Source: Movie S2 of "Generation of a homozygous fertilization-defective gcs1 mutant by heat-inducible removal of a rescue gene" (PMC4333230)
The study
The authors kept gcs1 mutant plants going with a GCS1 rescue transgene that heat shock can cut out by Cre-loxP, then examined pollen of the heat-treated plants.

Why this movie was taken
To watch sperm cells from a heat-shocked gcs1 plant (line #3-1) directly, in a semi-in vivo assay in which pollen tubes grow out of a cut style to isolated ovules in culture medium. Sperm nuclei carry HTR10-mRFP (magenta; arrowheads in the first frame); nuclei of the female gametophyte carry H2B-GFP (green). Heat-induced recombination also switches on H2B-tdTomato, which can label the pollen vegetative nucleus in the red channel. Single panel, maximum projection of seven confocal planes 3 µm apart; the methods give one time point every 5 min. The printed clock runs from 0 to 60 min; 0 min is the last frame before pollen tube discharge. No scale bar is visible in the frames supplied.

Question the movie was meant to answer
Where are the sperm nuclei over time relative to the female nuclei in this ovule?

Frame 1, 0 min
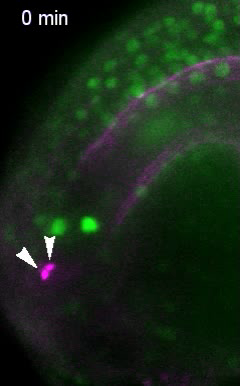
This is an Arabidopsis ovule about to receive sperm. Its embryo sac contains an egg cell, a central cell and two synergids; the synergids attract the pollen tube, and one normally receives its contents. In wild-type ovules, other work shows that discharge takes seconds to a minute and leaves both sperm between egg and central cell. They wait there for several minutes, then one fuses with each. The sperm nuclei then travel separately to the female nuclei, where their chromatin merges and the HTR10 signal spreads and fades. GCS1 is the sperm-surface fusogen for this step, so sperm lacking it should be delivered but should not fuse. Heat shock excises the rescue gene, and the movie asks whether these sperm behave that way.

At 0 min the sperm are still undelivered. Their two HTR10-mRFP nuclei are compact and touching, as expected for a pair carried as one unit in the tube, and lie clear of the H2B-GFP nuclei, probably on the micropylar side. Two small bright female nuclei and a fainter one sit near this end. Deeper lies a very faint rounded GFP body, and deeper still a large diffuse one. In the wild-type movie of the same study, sperm nuclei travel to a dim nucleus and a large one in these positions and pass the small bright pair by. These are therefore probably egg, central cell and synergid nuclei respectively, although here the egg candidate is barely above background. Many integument nuclei also carry GFP. The tube itself is unmarked, and no separate vegetative nucleus can be distinguished.

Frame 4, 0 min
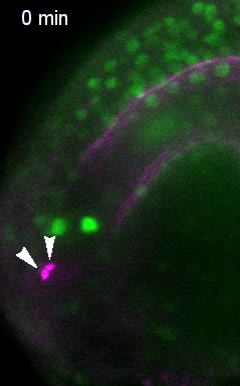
The sperm pair has not yet been released, and no biological time has passed: the clock still reads 0 min, so this is the same pre-discharge time point held on display. The two HTR10-mRFP nuclei remain touching and apart from the bright H2B-GFP nuclei, but this cannot be read as sperm pausing or the tube stalling.

The held view does fix the baseline for what follows. With sampling every 5 min, discharge, which takes at most about a minute in wild-type ovules, will probably fall between two time points and appear as a single jump of the pair toward the female nuclei. That jump would report delivery by the tube, which should not need GCS1. The informative part comes afterwards: whether the two nuclei then separate and each reach a female nucleus, or stay together and compact.

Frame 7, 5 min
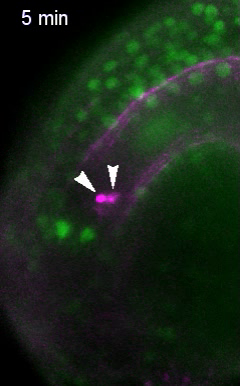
The pollen tube has discharged: within one 5 min interval the sperm pair has been carried past the two bright H2B-GFP nuclei and deeper into the embryo sac, about four times the pair's own length. The move is probably driven by tube contents bursting into the receptive synergid, so gcs1 sperm appear to be delivered, as expected if GCS1 acts only later. The likely destination is the egg-central cell boundary, but no membranes are marked to confirm this.

The HTR10-mRFP nuclei remain compact and touching, clear of both bright female nuclei and of the large diffuse nucleus. In projection they land over the faint body that may be the egg nucleus, so closeness to it cannot be read as entry into the egg. Nor does the pair's rest yet show a fusion failure, since wild-type sperm also pause here for several minutes.

Both bright female nuclei have shifted toward the micropyle, and the one nearer the delivered sperm has lost about half its signal, while integument nuclei hold their place and brightness. A whole-ovule focus change is therefore unlikely. A similar nucleus dims at discharge in the wild-type movie of the same study, so this is probably the receptive synergid's response and not a gcs1 effect. Faint red haze beside the sperm may be a vegetative nucleus remnant carrying H2B-tdTomato, but could be out-of-focus sperm signal.

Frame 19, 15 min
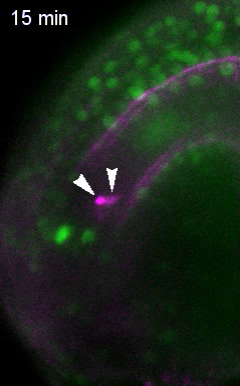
The delivered sperm are holding their position: 10 to 15 min after discharge, the two HTR10-mRFP nuclei are still touching, and neither has set off toward a separate female nucleus. In wild-type ovules the pause averages roughly 7 min before the sperm fuse and part (PMC9909283), and in this study's wild-type movie the pair has parted by 10 min, so this pair is starting to outlast it. That fits arrest before gamete fusion, as expected without GCS1, but individual pauses vary and a slow wild-type pair is not yet excluded.

The deeper sperm nucleus has dimmed by nearly half since 5 min and blurred, while its partner stays compact and bright. Both overlap the faint body that may be the egg nucleus, but the fading signal does not spread to fill it, so tilt or drift out of focus is likelier than chromatin decondensing after fusion.

Of the two bright female nuclei, the one nearer the sperm is only slightly dimmer than just after discharge, so most of its loss came with the burst itself; the other has become narrower. The large diffuse GFP signal deeper in the sac is probably the central cell nucleus, which would place the sperm between it and the micropylar cells.

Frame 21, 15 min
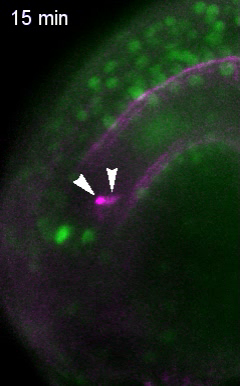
The sperm pair is unchanged because no biological time has passed: the clock still reads 15 min and this is the same time point held on display. It adds nothing to the length of the pause, so the case for arrest before fusion is no stronger than before.

The held view does show what remains undone. Both HTR10-mRFP nuclei still lie side by side, separated by a clear gap from the two bright H2B-GFP nuclei on the micropylar side and by a longer one from the probable central cell nucleus. After fusion, a wild-type sperm nucleus is drawn across such a gap by the female cell's actin (PMC4221737), so a nucleus left outside that cytoplasm should stay put. The uncrossed gap to the central cell nucleus and the failure to part are therefore the informative features; the faint egg nucleus candidate overlaps the pair in projection and offers no such test. Without membrane markers this is only indirect evidence, and a delay in nuclear migration after fusion would look similar.

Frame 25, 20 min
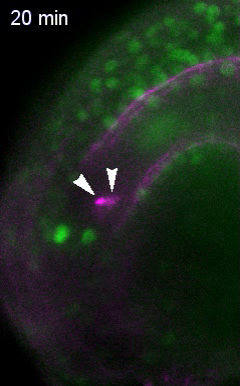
The sperm pair is still parked where the pollen tube delivered it, now 15 to 20 min after discharge and at least twice the average wild-type pause. Both HTR10-mRFP nuclei remain side by side, and the gap to the probable central cell nucleus has not closed. In this study's wild-type movie, one sperm nucleus has by this time reached the central cell nucleus and the other lies beside the egg nucleus. Arrest before fusion is therefore more likely here, though plasma membrane fusion itself remains unseen.

The brighter sperm nucleus is slightly less compact-looking at its core, but its signal has not spread into female chromatin, so bleaching or focal drift is likelier than decondensation.

The female nucleus nearer the sperm keeps the lower level it reached at discharge, and the other is slightly rounder again. No further synergid breakdown is visible, so the drop at discharge stands as a single early response and the narrowing was probably a small movement.

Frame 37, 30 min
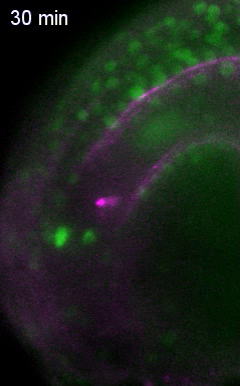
The sperm remain stalled where the tube left them, now 25 to 30 min after discharge and more than three times the average wild-type pause. The HTR10-mRFP nuclei still lie end to end, and neither has closed the gap to the probable central cell nucleus or moved back toward the bright micropylar H2B-GFP nuclei. A single slow gamete is a weak explanation when both sperm stay put, as expected if neither has entered female cytoplasm for lack of GCS1. A failure of nuclear migration after fusion still cannot be ruled out.

The bright sperm nucleus stays compact, and its blurred partner fades only a little more without widening, supporting tilt or focus over decondensation. The faint red haze beside them persists at nearly the level it had at 10 min although the sperm signal has fallen, so it is probably not just sperm blur; a vegetative nucleus remnant or other pollen tube contents are possible.

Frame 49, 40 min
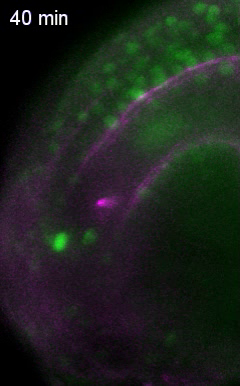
The sperm remain arrested at their delivery site 35 to 40 min after discharge. In this study's wild-type movie, one sperm nucleus has by now merged with the edge of the central cell nucleus and the other has begun to overlap the egg nucleus and broaden. Here the HTR10-mRFP nuclei are still together, one compact and the other blurred. The faint body that may be the egg nucleus still lies behind them, but their signal dims slightly without spreading through it, which fits bleaching or focus better than decondensation. Continued arrest of both supports a block at gamete fusion, though membrane fusion itself is still unseen.

The brightest female nucleus has been creeping away from the sperm toward the micropyle since about 30 min, most clearly between 35 and 40 min, while its neighbour and the integument nuclei barely move. This is probably local movement within its own cell, so the embryo sac may still be active while the sperm stay put. The neighbouring nucleus, steady since 20 min, begins to dim again and shows a darker centre, possibly a nucleolus; degeneration and focus both remain possible.

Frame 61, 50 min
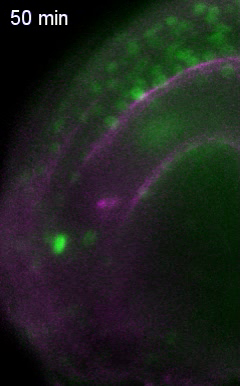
The sperm pair is still arrested 45 to 50 min after discharge. Both HTR10-mRFP nuclei remain end to end at the delivery site, without approaching the probable central cell nucleus or the two H2B-GFP nuclei on the micropylar side. The longer both stay together, the less an ordinary delay explains it and the better a block at gamete fusion does, although a failure of nuclear migration after fusion is still not excluded.

The brighter sperm nucleus loses about half its signal stepwise over these 10 min but remains the brighter of the two. Because its blurred partner loses only about a quarter, even bleaching cannot be the whole explanation; tilt or focal drift probably contributes, and early deterioration of an unfused sperm is possible. The dimming occurs over the faint egg nucleus candidate, but the signal does not widen to its outline, so it does not look like HTR10 spreading into female chromatin. The red haze beside the pair holds its level meanwhile, so it is unlikely to be sperm blur alone.

The brightest female nucleus stays strong, while its neighbour loses about a quarter of its signal. Most integument nuclei and the probable central cell nucleus hold theirs over the same interval, so this fading is local, which slightly favours degeneration, but a local shift in depth remains possible.

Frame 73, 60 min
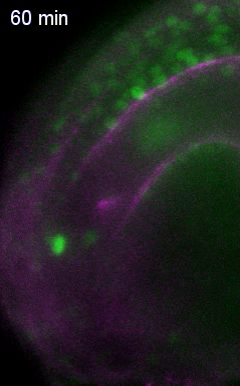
The sperm pair ends the movie still arrested, 55 to 60 min after discharge, when wild-type sperm nuclei would normally have reached their female partners. The HTR10-mRFP signal stays at the delivery site, between the micropylar H2B-GFP nuclei and the probable central cell nucleus; since 5 min it has crept by less than a quarter of the pair's initial length, and toward the micropyle.

The deeper sperm nucleus fades by 55 min, and by 60 min the pair is a dim, tapered streak in which two nuclei are hard to separate. Some integument nuclei also fade at 60 min while others hold, so focal drift contributes and sperm deterioration need not be invoked. The streak lies over the faint egg nucleus candidate without filling it, unlike the broad pale patch that sperm chromatin makes within the egg nucleus of this study's wild-type movie at the same time. Entry of one sperm into the egg is therefore unlikely but, with overlap in projection, not excluded. The brightest female nucleus persists and its neighbour remains faint, leaving synergid breakdown unresolved.

Delivery followed by prolonged arrest of both sperm is what loss of the GCS1 fusogen predicts. Still, this is one ovule without membrane markers, and the ambiguous red haze cannot confirm that this pollen had lost the rescue gene.

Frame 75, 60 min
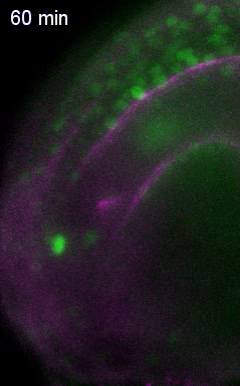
The sperm are unchanged because no biological time has passed: the clock still reads 60 min and this is the last time point held on display. The arrest therefore counts as 55 to 60 min after discharge and no longer.

The held view gives the movie's answer on position. The residual HTR10-mRFP signal lies where the pollen tube delivered the sperm, with clear gaps to both micropylar H2B-GFP nuclei and to the probable central cell nucleus, and overlapping in projection only the faint body that may be the egg nucleus. No sperm nucleus has gone to the central cell nucleus, and none visibly spreads within the egg candidate. The simplest reading is that delivery worked but both sperm stayed outside the female cells, probably for lack of GCS1. The wild-type movie of the same study, where the pair parts within 10 min, argues against a general slowing in culture. One ovule of each kind is thin evidence, though: in a comparable assay 2 of 17 non-irradiated ovules given normal sperm also failed to fertilize (PMC7835324). A membrane marker and more ovules would be needed to show the block directly.

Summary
A pollen tube delivers two sperm into the embryo sac. In wild type, GCS1 on the sperm surface lets one fuse with the egg cell and the other with the central cell, and each sperm nucleus then travels to its female partner. At 0 min the HTR10-mRFP pair was still undelivered, beside the micropylar H2B-GFP nuclei. By 5 min discharge had carried it past them, probably to the egg-central cell boundary, while the micropylar nuclei shifted and one lost about half its signal. The pair then stayed there, moving less than a quarter of its initial length over the next 55 min. At 15 and 20 min it had outlasted the average wild-type pause of roughly 7 min; in this study's wild-type movie the pair parted by 10 min. It dimmed, probably through focal drift with some bleaching, without visibly spreading into female chromatin. The simplest account is that delivery succeeded but neither sperm fused, as loss of GCS1 predicts. Fusion was not imaged directly, this is one ovule, and this pollen's loss of the rescue gene was not confirmed.

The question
Before discharge, the sperm nuclei lie together outside the cluster of micropylar female nuclei (0 min). After it, they lie deeper, between the micropylar nuclei, probably synergid, and the large diffuse signal that is probably the central cell nucleus. They stay there, separated from both by persistent gaps (15, 20 and 50 min). A very faint GFP body, present there before the sperm arrive and placed like the egg nucleus of the wild-type movie, overlaps them in projection throughout. At 60 min the signal is in the same place, though the two nuclei are hard to separate. The movie therefore answers clearly that no sperm nucleus went to the central cell or micropylar nuclei. It is less decisive for the egg side, where projection hides depth; the evidence there is that the pair never parts and its signal never spreads through the faint body. It supports a fusion block without proving it.

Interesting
1. The micropylar nucleus nearest the delivered sperm loses about half its signal at discharge (by 5 min), stays roughly level to about 30 min, then fades to faint by 50 min while its neighbour stays bright. A similar drop at discharge occurs in the wild-type movie, so that step is probably the receptive synergid's response and independent of GCS1; the later fading is stronger here. Focus is the alternative for the late phase. Confidence is moderate for the first step and low for the second. A synergid-specific marker with full z-stacks would test it.

2. The sperm nuclei remain close together for almost an hour, whereas the wild-type pair parts by 10 min. Unfused sperm may stay joined to each other, or be gripped between the egg and central cell, without GCS1; other work reports that gcs1 sperm still attach to female gametes (PMC4160995). That they stay together is fairly certain through 50 min; the cause is a guess. Sperm membrane markers, and sperm lacking known adhesion factors, could separate these options.

3. Diffuse red signal rises steadily from 5 to 60 min in the tissue around the micropylar end, while the upper integument hardly changes. A weaker rise occurs in the wild-type movie, so it is not specific to gcs1 sperm. It could be autofluorescence from stress or repeated illumination, or a response to pollen tube contents. Confidence is good for the rise and low for the cause. Spectral imaging of ovules with and without discharge, including unlabelled ones, would test it.

